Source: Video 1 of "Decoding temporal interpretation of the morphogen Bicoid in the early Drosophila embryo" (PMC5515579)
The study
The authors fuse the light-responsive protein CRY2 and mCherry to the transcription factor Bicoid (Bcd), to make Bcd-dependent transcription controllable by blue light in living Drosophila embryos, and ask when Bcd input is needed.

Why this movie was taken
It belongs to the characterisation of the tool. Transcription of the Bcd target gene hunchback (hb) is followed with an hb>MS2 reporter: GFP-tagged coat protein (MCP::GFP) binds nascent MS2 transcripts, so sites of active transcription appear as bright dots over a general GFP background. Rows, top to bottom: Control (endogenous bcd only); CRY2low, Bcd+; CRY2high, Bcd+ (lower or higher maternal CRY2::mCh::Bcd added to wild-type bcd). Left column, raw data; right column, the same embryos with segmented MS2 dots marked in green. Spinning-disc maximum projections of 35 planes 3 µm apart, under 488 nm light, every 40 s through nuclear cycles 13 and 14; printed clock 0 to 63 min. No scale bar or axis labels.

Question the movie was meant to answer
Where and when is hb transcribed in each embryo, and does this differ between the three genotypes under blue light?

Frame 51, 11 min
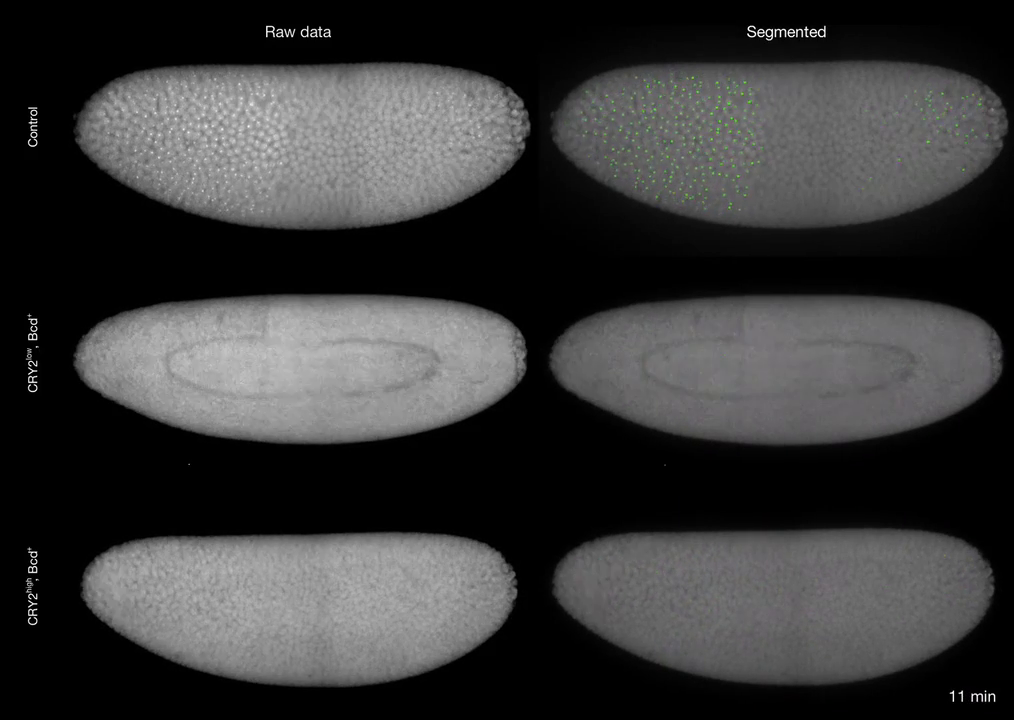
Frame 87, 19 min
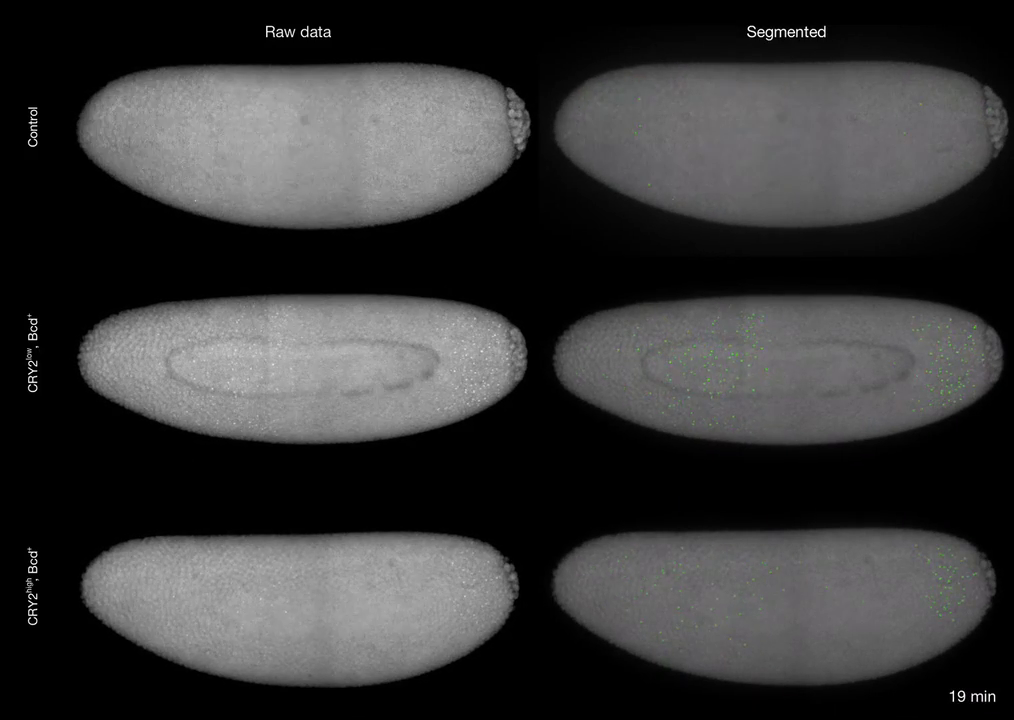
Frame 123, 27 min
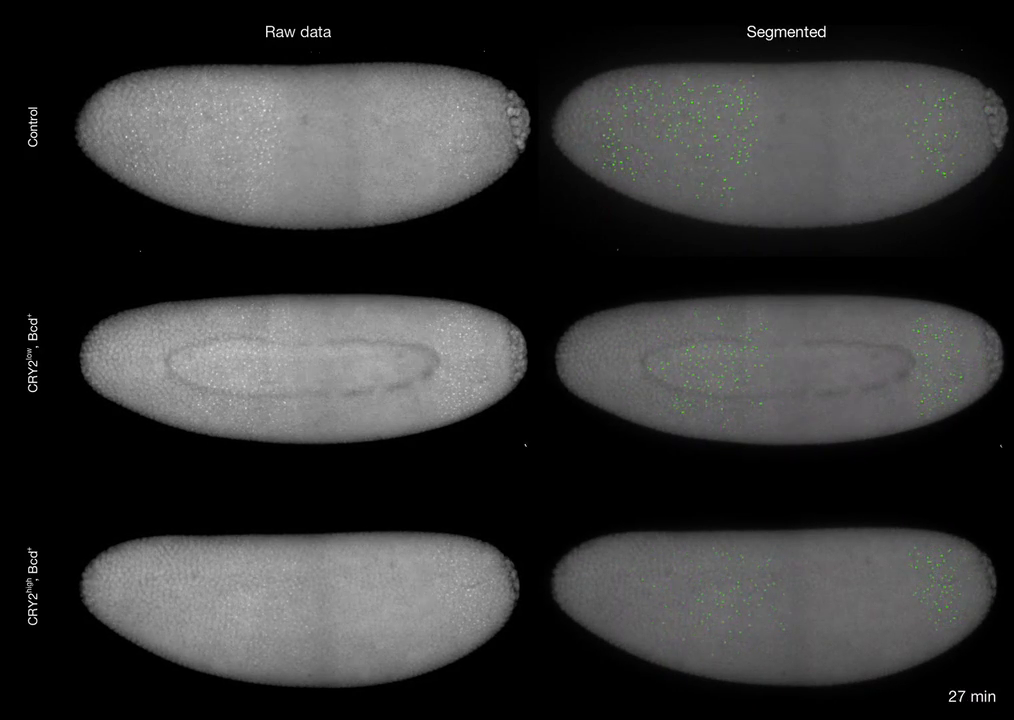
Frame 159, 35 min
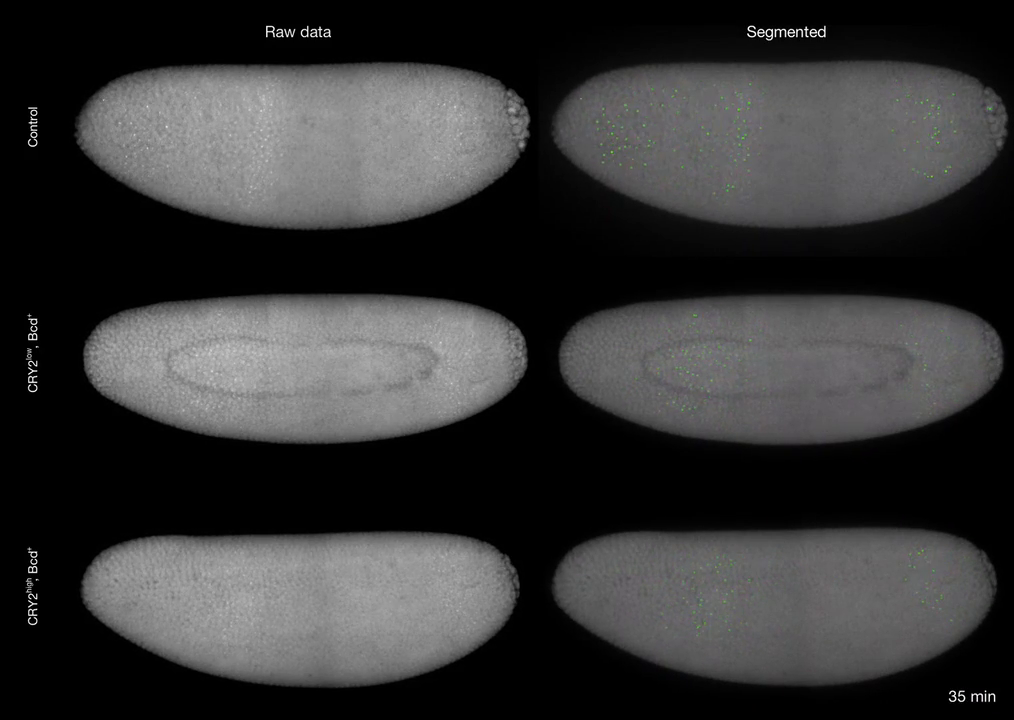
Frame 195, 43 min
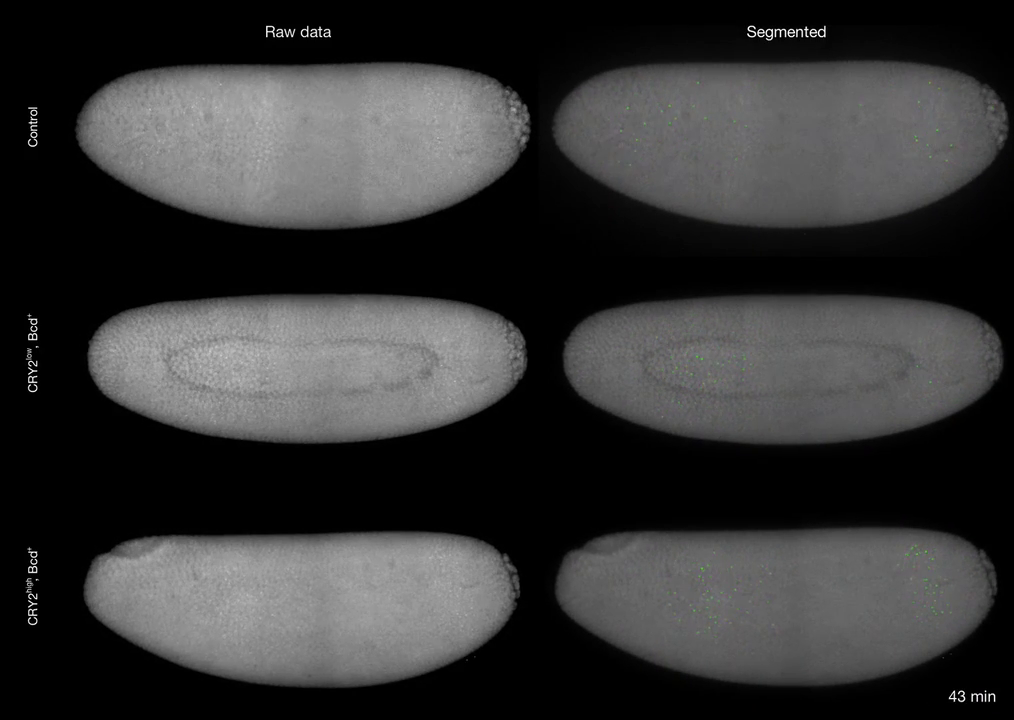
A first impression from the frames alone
Hb is lost most where Bcd should be highest, rather than first at the mid-embryo edge. Seen: both CRY2 embryos concentrate sites toward the rear of the anterior half and leave the anterior-most quarter almost silent, while control sites reach nearer the pole. Established: simply lowering Bcd activity should shift the hb border forward and lose rear nuclei first. Inference: interference may follow fusion concentration, so the fusion silences the tip and spares the low-fusion margin. Alternatives are Torso signalling damping Bcd at the tip, a curved surface hiding dots, or the contact ring in CRY2low.

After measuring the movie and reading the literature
Light-blocked Bicoid silences hunchback most near the head
In the two embryos shown that carry a light-sensitive version of the head-organising protein Bicoid, its target gene hunchback is lost most near the head and survives in a band closer to the middle, possibly because a second control element that needs little Bicoid works there.

Not tested first: there are no replicate cycle-14 embryos, no dark CRY2 embryo showing the tip and no enhancer-specific reporter. Cause is therefore open, and what follows concerns two CRY2 embryos and one control.

In the control, cycle-14 hunchback (hb) is active from about 56 to 90% egg length. In 2 of 2 CRY2 embryos the front of that domain is nearly free of marked dots: 6% of anterior dots lie in the front quarter, against 41% in control. Aligned by cycle-14 start, the CRY2 to control ratio in the first 8 minutes rises from about 0.05 at 80-90% to a maximum of 0.70 (low) and 0.33 (high) nearer the middle.

The raw column agrees clearly for CRY2low. For CRY2high it agrees for bright spots (tip share 0.14 against 0.42 in control) but hardly at a lenient threshold (0.39) and only mildly for lasting tracks (0.33 against 0.42), so the marked dots probably overstate its loss. Spots added artificially were found as well at the CRY2high tip as behind it, and dots near the curved posterior pole are plentiful, so curvature is not the main cause.

The interpretation is half right. The border does not retreat first; early on it lies further back than control, as extra Bcd could produce. But in 2 of 2 CRY2 embryos it moves forward later while control stays still.

The late band is best read, at about 50%, as hb's second programme. In cycle 14 a stripe without direct Bcd input, run by gap genes such as Kr, normally takes over, and under light the Kr border moves forward to about 65%, near this band. Against it, cycle 13 already shows a weaker gradient, and the source reports that stripe activity is not recovered late, in another background. A falling ratio of fusion to endogenous Bcd is unlikely, because both use bcd regulatory sequence; absolute concentration remains possible.

The paper partly contains this. It plots lower Hb protein at 80% EL after light through cycle 14, yet calls inhibition of transcription uniform along the axis, from cycle-13 tracks longer than 160 s. Its two panels differ: one CRY2high embryo is lowest at the front, the other is not. The figures that do plot cycle-14 dots leave the tip out of the field.

I file it as a new case of a known division of labour at hb.

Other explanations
1. Fusion concentration (first reader), about 20%. For: mCherry peaks at 90-95% EL; cycle-13 ratios rise rearward. Against: the fusion uses bcd regulatory sequence with about 80 µm length scale, so its RATIO to endogenous Bcd should be roughly flat (inference); only absolute concentration could work. CRY2high is not more tip-depleted than CRY2low: 0.06 and 0.06 in green dots, and weaker in raw tracks, 0.33 against 0.20. Untested: mCherry and MS2 in one embryo.

2. Terminal (Torso/Tll/Hkb) repression unmasked by weak Bcd, about 12%. For: the source's model includes Tll and Hkb as inputs. Against: the cleared zone reaches 75% EL and starts in cycle 13. Untested: no torso data.

3. Extra Bcd dose moving the pattern back, contributory, about 8%. For: the early rear edge lies 5-9% EL further back. Against: that does not empty 75-90% EL, filled in control. Untested: no full-length dark CRY2 embryo; Fig 2 supp 3-4 images only the middle.

4. Curvature, depth, contact ring or segmentation, about 5% for the whole effect. For: the CRY2high depletion is much weaker in lenient raw counts. Against: no tip loss of injected spots in CRY2high; CRY2high has no ring; CRY2low dots lie on both sides of the ring; dots near the posterior pole are plentiful.

5. Chance or orientation, about 5%. One embryo per genotype; CRY2low is seen from another side.

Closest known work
Nearest: PMC5515579 (source, opened). Same embryos; most anterior fates most sensitive to Bcd loss, and Hb protein lower at 80% EL. Left as new: tip-weighted loss of hb dots in cycle 14 in 2 embryos, followed by a forward-moving residual band, set against its statement of uniform inhibition.

PMC3639989 (Liu and Ma 2013, opened): primary hb decays in cycle 14 while a PS4 stripe without direct Bcd input takes over. Fixed embryos, no light tool; it reports position-independent shutdown.

PMC4368514 (opened): stripe enhancer under Kr, Hb and Kni. Modelling, no Bcd block.

PMC9019726 (Singh 2022, opened): hb responds to Bcd change within minutes; weaker constructs move the Hb border forward. Embryos of uniform identity, so no tip-versus-rear comparison.

PMC4532966 (Bothma 2015, opened): hb enhancers combine differently at the front and near the border; stripe enhancers act later in cycle 14. No Bcd block.

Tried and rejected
Duplicate frames: sampling thinned to one in three. Staging: CRY2 embryos enter cycle 14 earlier; realigned and the pattern stays. Missed segmentation: raw detector agrees for CRY2low at every threshold, for CRY2high only at stricter ones; a noise-percentile version was confounded by tip texture. Loss of detectability at the tip: injected spots show none in CRY2high, a small one in CRY2low. Ring and curvature: rejected as main cause. Fusion-to-endogenous ratio falling rearward: not expected from bcd regulatory sequence. Video 2: no hb signal. Eight searches turned up no paper reporting tip-weighted loss of hb dots.

